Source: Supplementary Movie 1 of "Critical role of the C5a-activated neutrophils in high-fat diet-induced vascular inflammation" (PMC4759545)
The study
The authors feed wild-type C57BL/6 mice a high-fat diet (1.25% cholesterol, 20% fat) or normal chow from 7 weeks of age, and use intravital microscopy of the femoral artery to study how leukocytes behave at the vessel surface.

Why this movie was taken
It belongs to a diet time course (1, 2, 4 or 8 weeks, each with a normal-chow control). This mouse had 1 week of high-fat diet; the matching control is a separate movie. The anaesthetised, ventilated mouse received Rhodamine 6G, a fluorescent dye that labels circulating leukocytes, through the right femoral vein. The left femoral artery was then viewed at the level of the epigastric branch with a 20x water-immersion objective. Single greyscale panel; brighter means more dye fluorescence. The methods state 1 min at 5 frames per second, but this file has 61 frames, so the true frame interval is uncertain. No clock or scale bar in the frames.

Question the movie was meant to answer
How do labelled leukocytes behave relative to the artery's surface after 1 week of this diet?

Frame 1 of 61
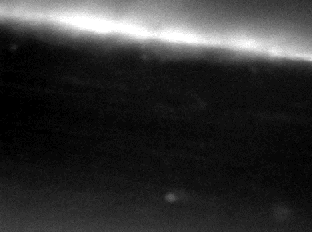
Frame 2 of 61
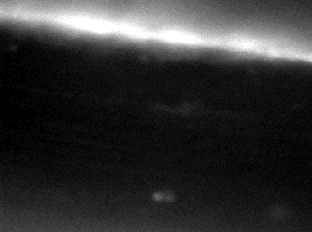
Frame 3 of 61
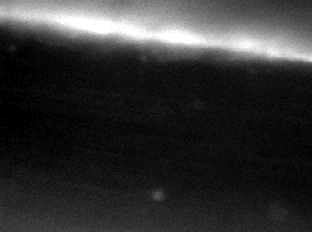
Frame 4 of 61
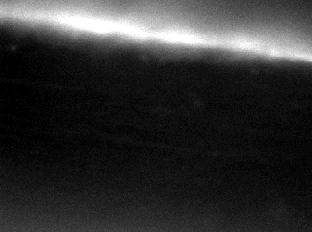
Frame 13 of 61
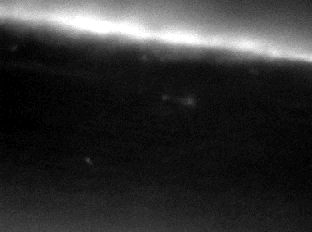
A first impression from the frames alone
The dim mid-vessel cell slows down over time, like a slow roller coming to arrest. Seen: the spot creeps along the axis in the direction taken by the passing cells. It covers most of its total distance (about one cell diameter) in the first 20 or so frames, then moves only slightly to the end. The nearest margin spot keeps its axial position, so tissue drift does not explain the creep. Known: in inflamed vessels, slow rolling on selectins can give way to integrin-mediated arrest. Inference: this may be one leukocyte (or platelet) going from slow rolling to near-arrest. If so, the artery is not wholly free of adhesion after one week. The cell is dim and its shape changes from frame to frame, so a wall cell at another depth or a focus change remains possible.

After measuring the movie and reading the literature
A creeping artery cell slows almost to a stop
In a mouse fed a fatty diet for one week, one faint labelled spot, probably a cell, crept about 10 micrometres downstream in the leg artery and slowed almost to a stop, although the movie's legend says that no cells interacted with the vessel surface.

What cannot be tested here comes first: the movie has no depth, no cell-type label and no blockade, so whether this object is a leukocyte inside the vessel, and which adhesion molecules act, remains inference.

White blood cells settle on a vessel wall by being caught, rolling slowly and stopping. The legend of this movie, from a mouse on one week of high-fat diet, says that the cells did not interact with the surface. One of the two slow spots in it looks like an exception.

The spot moves about 14 pixels downstream, near 10 µm by the figure's scale bar, three quarters of it by frame 22. Its speed falls from 0.83 pixels per frame to 0.19 and then 0.07. The last value is hardly above the slow stretch of the tissue, so a full stop is not shown. Three fixed features in the lumen do not shift at all.

One result goes against a simple reading: three fixed spots that change brightness fit as closely as one slowing spot plus a faint fixed arc, and better than a lone moving spot. They would, however, have to light up in order while their total stayed nearly constant, and the peak passes through the places between. One moving object needs fewer assumptions. The early image is broad, and passing cells hide frames 12-16.

The reading, slow rolling to near-arrest, is the best available at about 65%. Streaks suggest 5 frames per second, hence about 2.7 µm/s falling below 0.3, near published slow rolling. The second slow spot speaks against a general rule: left by a passer at frames 45-47, it waits and then moves on. Passing cells often brighten near the first spot (3 of 22), but no more than chance allows somewhere in the field, so capture is not claimed.

Of five other movies, one, at eight weeks of high-fat diet, has a spot that creeps about 9 pixels and slows while its neighbours stay. Two other high-fat movies and two chow movies have none, though chow backgrounds could hide it.

The paper partly has this: its bars show rolling at one week without a significance mark, while the still of what looks like this vessel is clipped to black. No single-cell slowing was found in what was read. Rolling to arrest is textbook biology. What is left is one time-resolved case and a caution about the legend.

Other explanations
1. Fixed features brightening in turn (~12%). For: three fixed spots equal the best RSS; a faint arc really is there. Against: needs an ordered hand-over at near-constant total brightness; worse AIC; two fixed spots fail.
2. Tissue drift or stretch (<3%). For: margin spots shift ~2-3 px. Against: slow, opposite axial directions; 0 px for three lumen features.
3. Focus change alone (~5%). For: spot sharpens. Against: neighbours do not shift or sharpen by a matching amount.
4. Cell crawling outside the lumen or within the wall (~10%). For: dim, depth unknown. Against: too fast at the likely 5 fps (established knowledge); not excluded at 1 fps.
5. Other or unknown (~5%).
Separately, the object may be a platelet or aggregate, not a leukocyte (~20%): Rhodamine 6G labels both (established knowledge).

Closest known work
Nearest: the source PMC4759545 (opened): same artery and diet, group counts of rolling and adhesion. Left as new: one time-resolved track of a spot slowing at 1 week in a movie whose legend denies interaction.
PMC5098908 (passages read): neutrophil slow rolling then adhesion in flow chambers (0.84-1.55 µm/s) and cremaster; same behaviour, other vessel.
PMC3591208 (passages): same group, femoral artery; adhesion in ApoE-/- but not wild type; counts.
PMC3098847 (passages): same artery, adipose transplant; adherent counts.
PMC8787128 (review, passages): rolling to slow rolling to arrest is the accepted sequence.
PMC3983478 (opened, no match). PMC3656870, PMC8230032: search openings only.

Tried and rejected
Drift: too small, wrong time course, and three fixed lumen features show none. Two fixed spots: worse. Three fixed spots: not excluded on fit alone, disfavoured by AIC and the ordered hand-over. My first model comparison used a fixed width and did not test three spots, so it overstated the case. Lone moving spot: inferior to moving spot plus faint arc. Complete stop from frame ~22: rejected; later stop unresolved. Secondary capture: P = 0.0016 at this site but 0.22 for any site, not claimed. A stricter tracker caught the spot only from frame 11; a gentler one served for the other movies. In that run the few upstream tracks in movies 2 and 4 are ~3 sigma. One run stopped with a coding error after its main results and was completed in a check.

